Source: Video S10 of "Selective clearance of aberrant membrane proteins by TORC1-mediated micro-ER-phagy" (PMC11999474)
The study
The authors work with budding yeast in which misfolded or excess membrane proteins build up in the endoplasmic reticulum, and test whether and how different stresses affect what happens to these proteins.

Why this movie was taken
It is part of the live-imaging description of the vacuole (the yeast lysosome) under mimicked nutritional stress. The cells are doa10Δ atg1Δ double mutants: they accumulate the misfolded protein Deg1-Vma12-GFP and lack a core macro-autophagy protein. They were treated with rapamycin (200 nM), which inhibits TORC1, for about 30 min before filming. Magenta is FM4-64, a dye labelling the vacuolar membrane. Only this one laser was used, to gain speed, so the GFP protein is not shown in the frames seen. Z stacks were taken every 2.5 s with 0.25 µm sections. A close-up of one vacuole is shown; the printed labels run from frame 2 (0 sec) to frame 4 (5 sec). The file has many more video frames than time points, so views may be held or repeated; whether the view is rotated is not stated. Scale bar 2 µm.

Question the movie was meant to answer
Does the shape of the vacuolar membrane change over a few seconds after rapamycin, and if so how?

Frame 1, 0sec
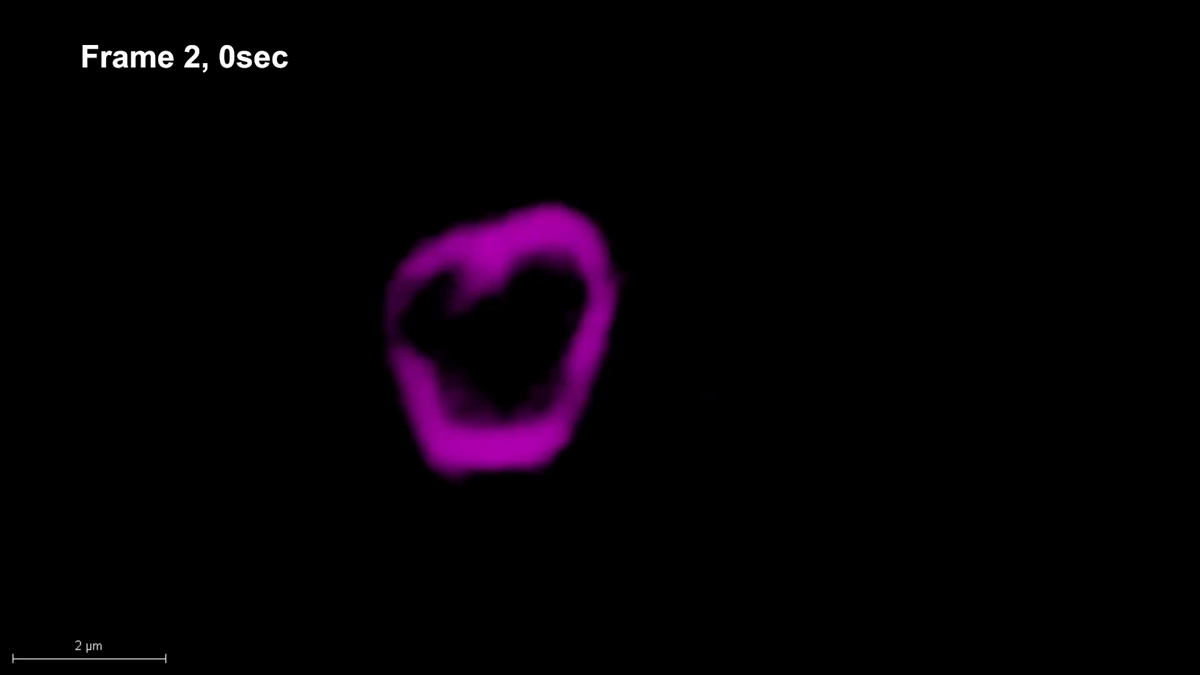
The yeast vacuole is an acidic, hydrolase-filled lysosome, and its membrane is where the cell takes in material to be degraded. FM4-64, a dye that is endocytosed and ends up in this membrane, outlines the organelle here, while the dye-free interior is the lumen. When nutrients are plentiful, TORC1 on the vacuolar membrane restrains autophagy; rapamycin inhibits it and mimics starvation. Losing Atg1 blocks macro-autophagy, so cargo such as ER carrying Deg1-Vma12 would need another route, for example microautophagy, in which the vacuolar membrane itself folds inward and engulfs it. The movie probes whether that membrane remodels within seconds.

After about 30 minutes of rapamycin, this vacuole, roughly 3 by 3.5 µm, is already deformed rather than a taut sphere. Its membrane bends into the lumen as a blunt, slanted fold about half a micrometre deep, and the opposite side is flattened between angular corners. This suggests membrane in excess of lumen volume, though neighbouring organelles could also press on it. The fold may be an early microautophagic invagination, but one time point cannot show whether it is growing, and with GFP unimaged, any cargo is unseen. One stretch of membrane stains weakly, perhaps a dye-poor lipid domain or membrane tilted out of focus.

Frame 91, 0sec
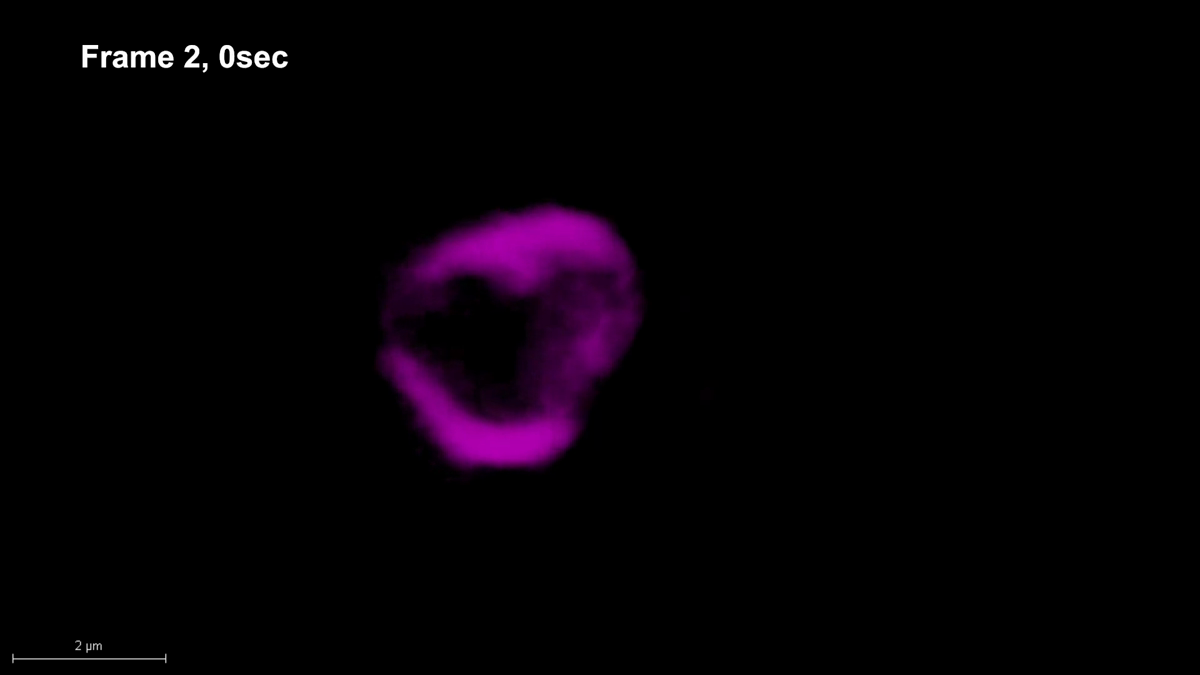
The vacuole has probably not remodelled here: the clock stays at 0 sec, and the smooth, coordinated change in outline fits the same 3D stack being turned, although rotation is not stated. Read that way, the new angle adds shape, because it pulls the infolding apart into two pieces. The blunt, strongly stained lobe shifts about 0.4 µm toward the strongly stained wall. The dim slanted tip slides the other way, toward the weakly stained stretch, and for a moment stands almost clear of the lobe as a dim rounded patch about 0.35 µm across before it is lost against that wall. Lobe and tip therefore lie at different depths, and the wedge seen at first was partly their overlap; losing sight of the tip should not be taken as retraction.

The opposite side wall, first seen edge-on as a strong FM4-64 line, opens into a dim sheet with a concave shoulder below it, so the vacuole is dented in more than one place. Because that wall dims simply as it faces us, the weakly stained stretch noted earlier need not be a dye-poor lipid domain. Whether the fold is growing remains unknown until the clock advances.

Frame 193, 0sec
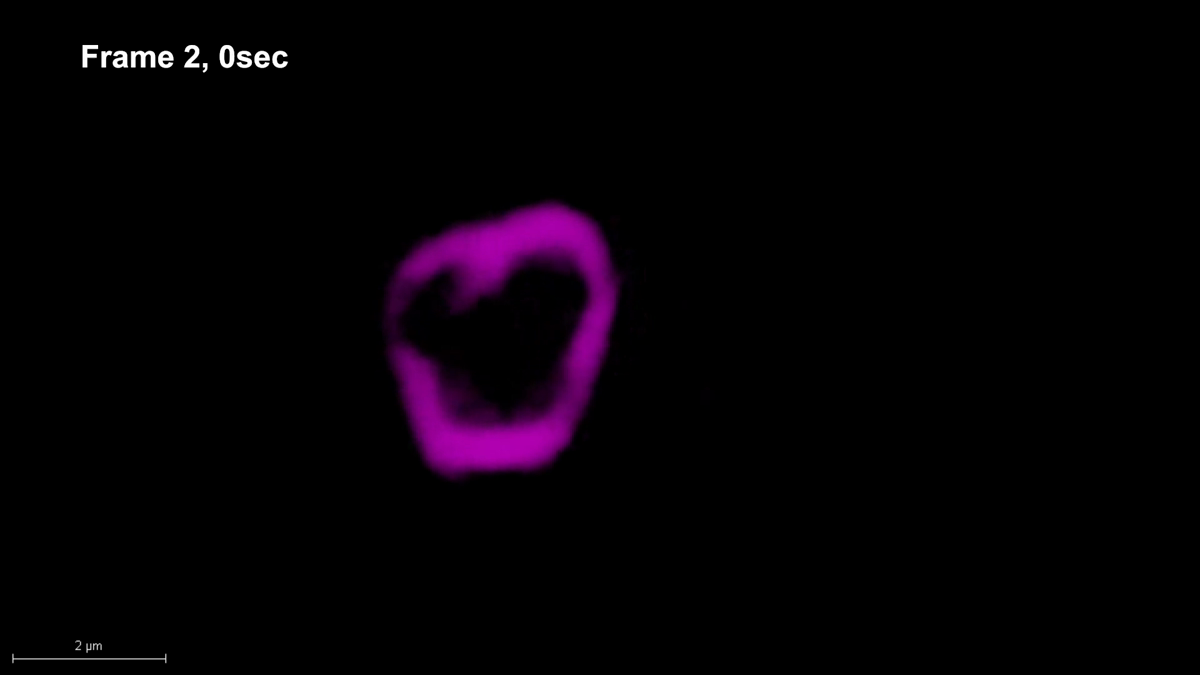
The vacuole is still at a single instant, 0 sec, and its membrane has very likely not moved: the outline passes back through the same intermediate shapes to its starting form, as expected if one 3D stack is turned back. The infolding's dim slanted tip slides back until it overlaps the blunt lobe again, so it had only been displaced and hidden by the angle, not retracted.

The blunt lobe is continuous with the vacuolar membrane at every angle, which favours a true inward bend; the dip in the outer surface above it, only about 0.06 µm, is too shallow to add much. FM4-64 fills the lobe with no visible gap, so its two membrane sheets probably lie closer together than light microscopy can separate. Any enclosed cargo would then have to be small or thin, though an internal membrane stuck to the wall could look similar. The dim tip, lying at another depth, need not be part of the same fold.

The opposite side wall regains a strong line edge-on, but the stretch beside the fold stays weak at every angle shown, so a dye-poor domain remains possible after all.

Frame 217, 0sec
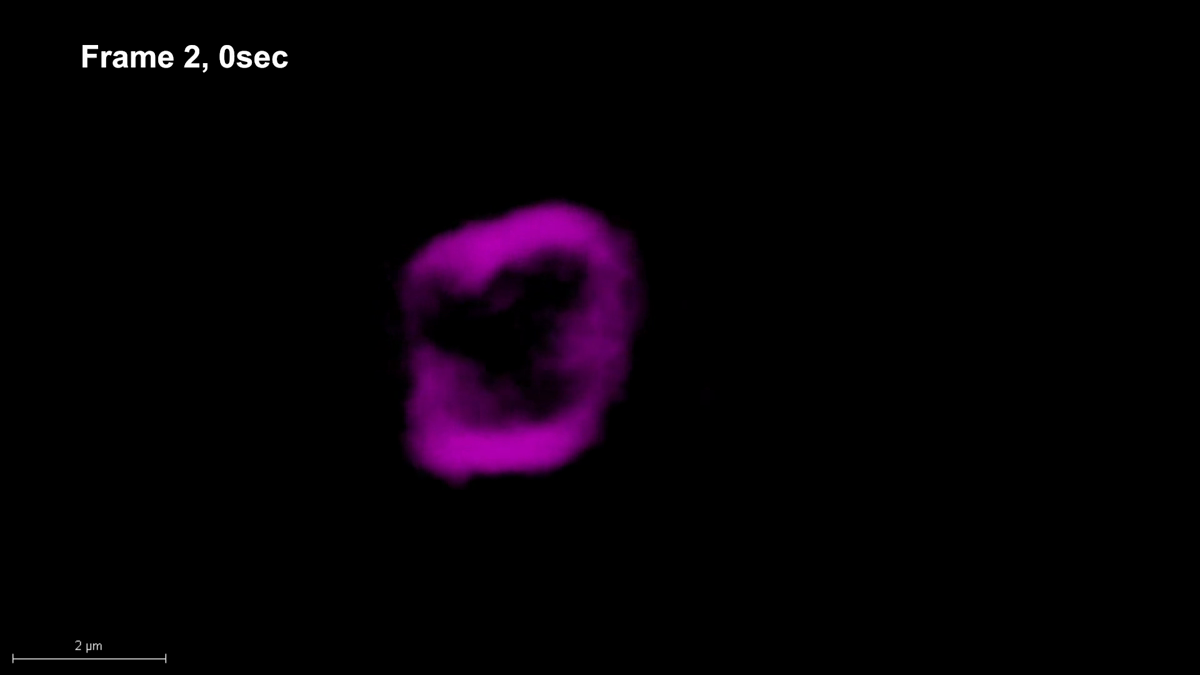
The vacuole again shows no sign of living movement: the clock is still at 0 sec, and the gradual change fits a renewed turn of the same stack, now past edge-on to the other side. The infolding's two parts show this, because each moves in the reverse sense to the first tilt. The blunt lobe shifts toward the weakly stained wall and shortens to a shoulder, while the dim tip slides out beyond it as a faint curved lip toward the strongly stained wall. That again places lobe and tip at different depths, so the infolding may be a slanted ridge or pocket, or two neighbouring membranes, and not a straight tube.

Both side walls spread from FM4-64 lines into dim, uneven sheets, as membrane running through the vacuole's depth should. The lumen still looks open rather than covered by membrane, so the rendering may include only the middle of the vacuole; whether the fold closes around anything cannot be judged. The wall below the weak stretch now spreads into a sheet that ends at a slanted edge there, which mildly favours a local dye-poor patch, although missing depth could leave the same gap.

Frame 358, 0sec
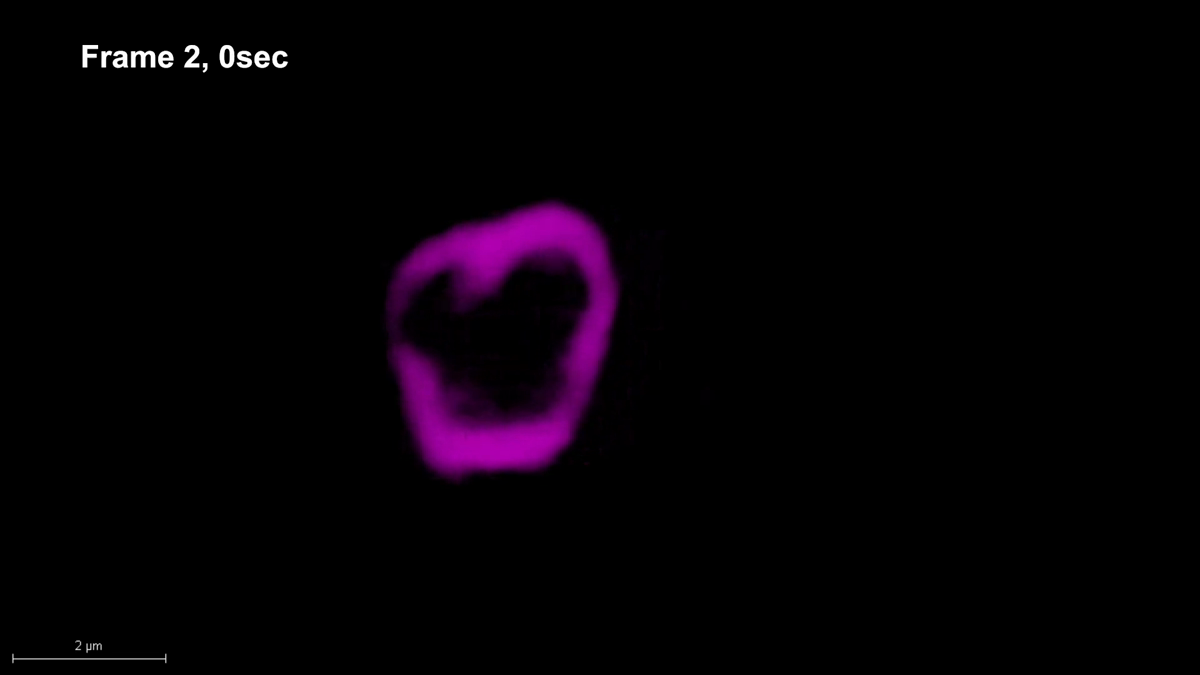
The vacuole is still at one instant, 0 sec, and its shape changes only with viewing angle: the tilt increases well beyond the last view, the far wall's sheet widening from about 1.0 to 1.7 µm, then reverses through the same outlines to the edge-on view. The fold-bearing and flattened sides keep their height and strong FM4-64 signal throughout, as expected if the turn runs about the axis joining them, and not if the vacuole swelled and shrank.

At the steepest tilt, the side walls spread across much of the lumen as dim, patchy sheets. This modifies my earlier remark that the lumen stays open: that partly reflected the smaller angle. A dark gap persists between the fold and the wall below the weak stretch, again compatible with locally dye-poor membrane or missing depth.

The blunt lobe blends into a broad thickening while the dim tip slides farther away from it, then the two overlap again as a slanted, blunt fold of the same depth. Nothing has retracted or regrown, so this remains the baseline for judging rapamycin-linked remodelling.

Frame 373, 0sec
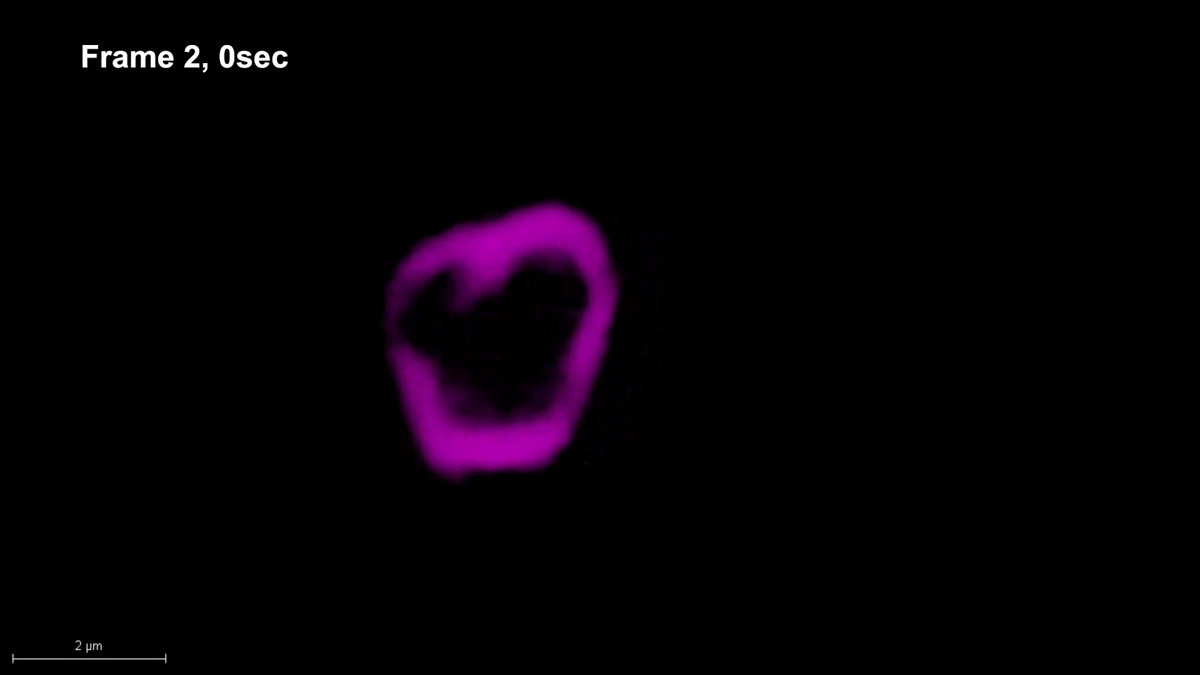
The vacuole has not visibly remodelled: the clock still reads 0 sec, and its outline, flattened base and infolding keep essentially the same shape and size. The slight thinning of the side walls fits the last few degrees of a turn toward the edge-on view, not membrane moving.

The fold still ends in a strong, blunt shoulder with a fainter lip on the side facing the weakly stained wall. The lip becomes slightly more distinct as the shoulder narrows, probably because less of the fold overlaps along the line of sight. This fits the earlier idea of a slanted ridge or pocket, and should not be read as the infolding growing. The weak stretch dims slightly further, but so small a change cannot separate dye-poor membrane from missing depth. Any response of the membrane to TORC1 inhibition over seconds has yet to be tested by a later time point.

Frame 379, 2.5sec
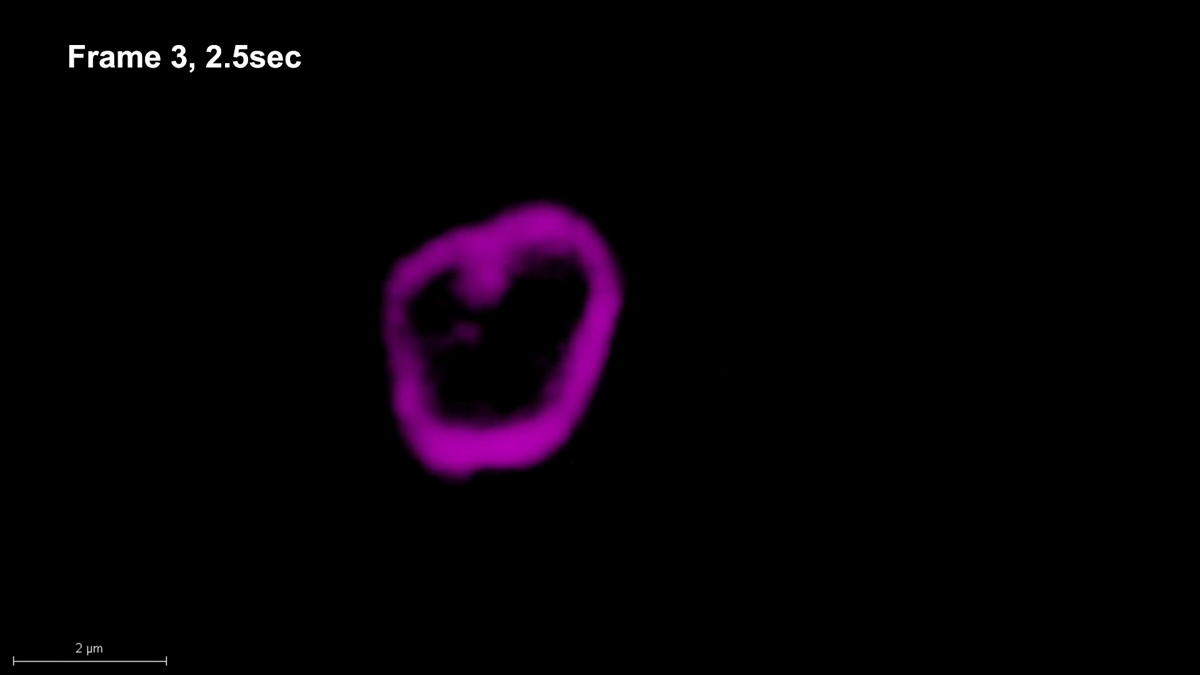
The vacuolar membrane has now changed shape within 2.5 s, the first difference here that can reflect living movement. The view is edge-on again, and the flattened base and the outer surface above the fold lie almost exactly where they did, so a new viewing angle is an unlikely cause. The infolding's blunt lobe has become a rounded knob about 0.6 µm wide and lost the dim slanted tip that lay against it. Its deepest point has hardly advanced, so the infolding has mainly been reshaped. A slack, fluid membrane can do this quickly by redistributing existing lipid, whether driven by microautophagy machinery or by passive fluctuation.

A small, dim FM4-64-positive spot now lies in the lumen about 0.4 µm beyond where that tip ended, with a faint strand toward the weaker side wall. It could be the same tip displaced inward, a second infolding, a thin tubule or an internal vesicle; no pinching-off was seen.

The outlined area grows by only about 4%, which argues against gross swelling or shrinkage. The weakly stained stretch is now continuous with its neighbours, so a stable dye-poor domain looks less likely than I suggested.

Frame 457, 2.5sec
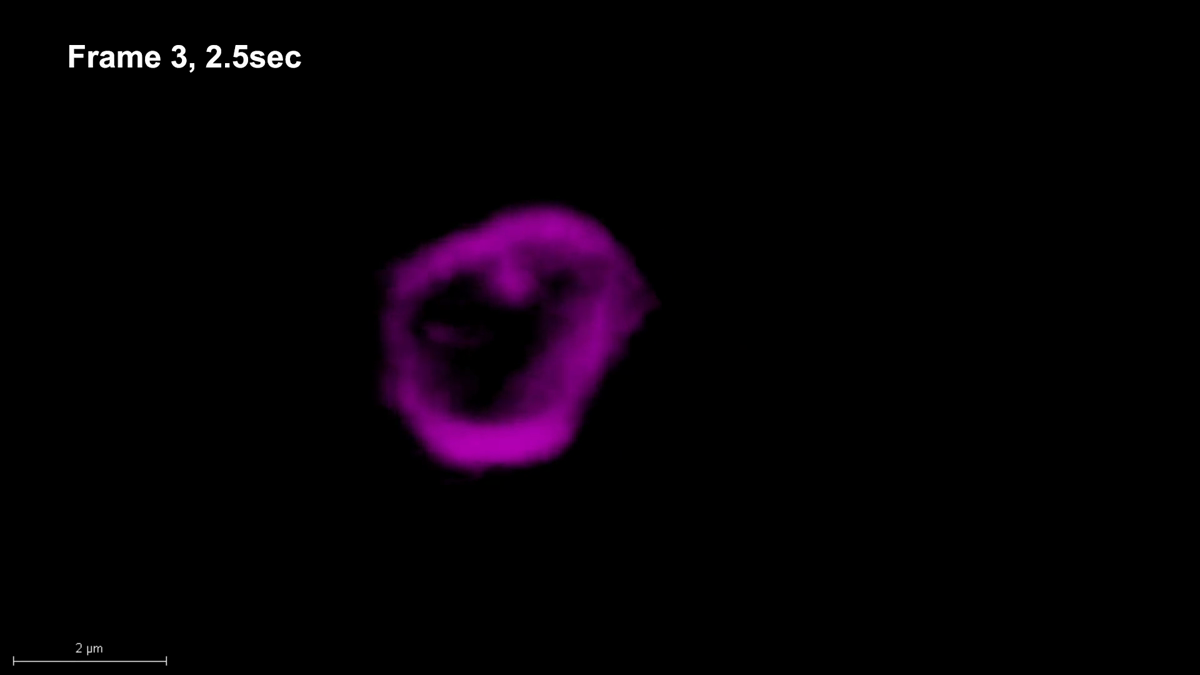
The vacuole has probably not remodelled further: the clock stays at 2.5 s, and the side walls spread smoothly into dim sheets while the top and base keep their height, as in the first turn at 0 s. The angled view instead clarifies what the membrane built between time points. The knob stays rounded as it shifts about 0.3 µm toward the strongly stained wall, the path the blunt lobe took at 0 s, so it is probably that lobe reshaped. It joins the wall through a stalk only about 0.1 µm narrower than its head, a difference too small to prove a neck. A bulbous pocket would suit microautophagic engulfment, but neither cargo nor scission is visible.

The FM4-64-positive spot shifts about 0.4 µm the opposite way, toward the weaker side wall. The two structures therefore lie at different depths, and the spot is unlikely to be a vesicle just released from the knob's tip. Its path resembles that of the dim tip seen at 0 s, about 0.4 µm farther into the lumen, so it may be that piece of membrane displaced inward. It lengthens into a faint streak, which favours a tubule or fold edge running through the lumen, although axial blur could stretch a small vesicle similarly.

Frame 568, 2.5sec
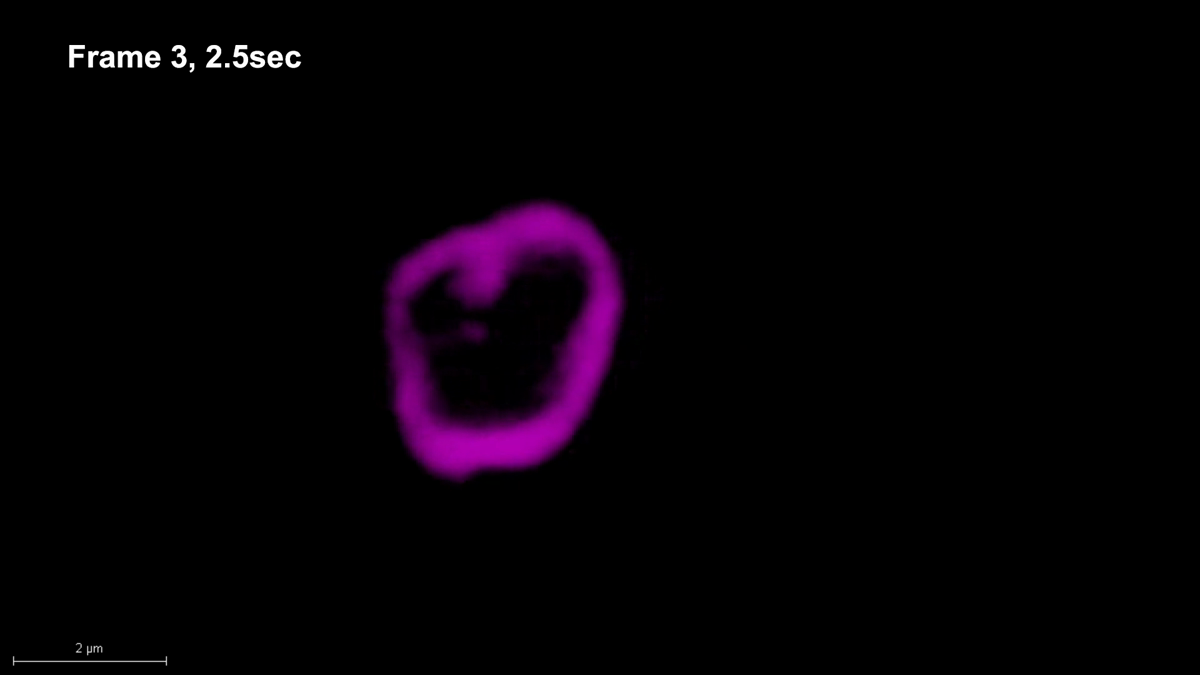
The vacuole is still at one instant, 2.5 s, and its membrane has most likely not moved: the side walls spread a little further into dim sheets, then close back into strong FM4-64 lines through the same outlines, as expected if the view turns and returns. The infolding regains its broad, blunt shape, with a shoulder toward the weaker side wall and a shallow dip in the outer surface above it. Its depth barely changes with angle, so the knob is a stable feature of this time point and the vacuole has not swallowed or released anything.

The luminal streak shortens back to a compact spot just beyond the knob. That closeness is therefore largely a line-of-sight overlap, and a dark gap separates them at every angle. The knob does not lengthen as the spot does, which mildly favours a tubule or fold edge running in depth. Axial blur of a small vesicle remains possible, and neither scission nor cargo can be judged here.

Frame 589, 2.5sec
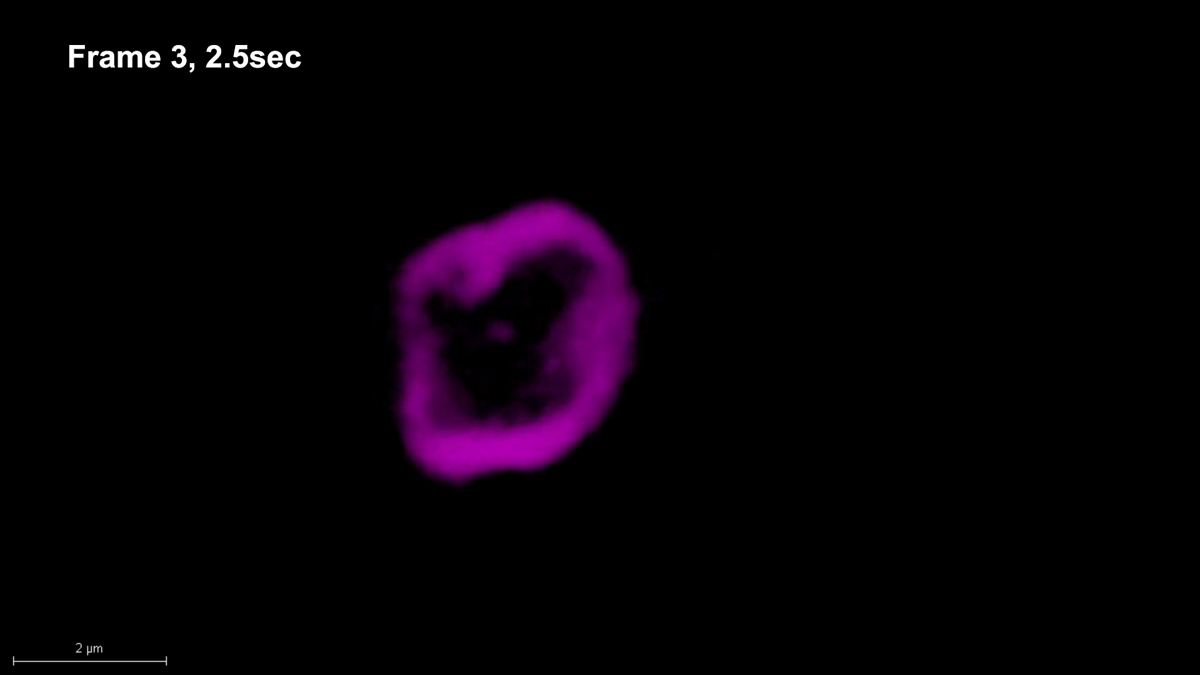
The vacuole shows no new remodelling: the clock stays at 2.5 s, and the side walls spread into dim sheets while the top and base hold their height. The infolding and the luminal spot now shift in the reverse sense to the earlier tilt, the spot moving away from the weaker side wall, so the view has probably turned past edge-on to the other side.

From here the infolding looks like a slanted hook, its tip leaning toward the weaker wall over a small, dim recess. The membrane may therefore be a curled flap or lopsided pocket, and I leaned too heavily on a symmetrical bulb. The comparable tilt at 0 s showed a blunt shoulder with a faint lip close beneath it and no separate spot, so the change between time points is not just viewing angle.

The FM4-64-positive spot stands clear of the infolding with dark lumen all around, stays compact at about 0.3 µm, near the resolution limit, and its faint strand fades. Axial blur should stretch it similarly on both tilts, so this mildly favours an obliquely running tubule or fold edge, although this turn may be smaller. Scission remains unseen.

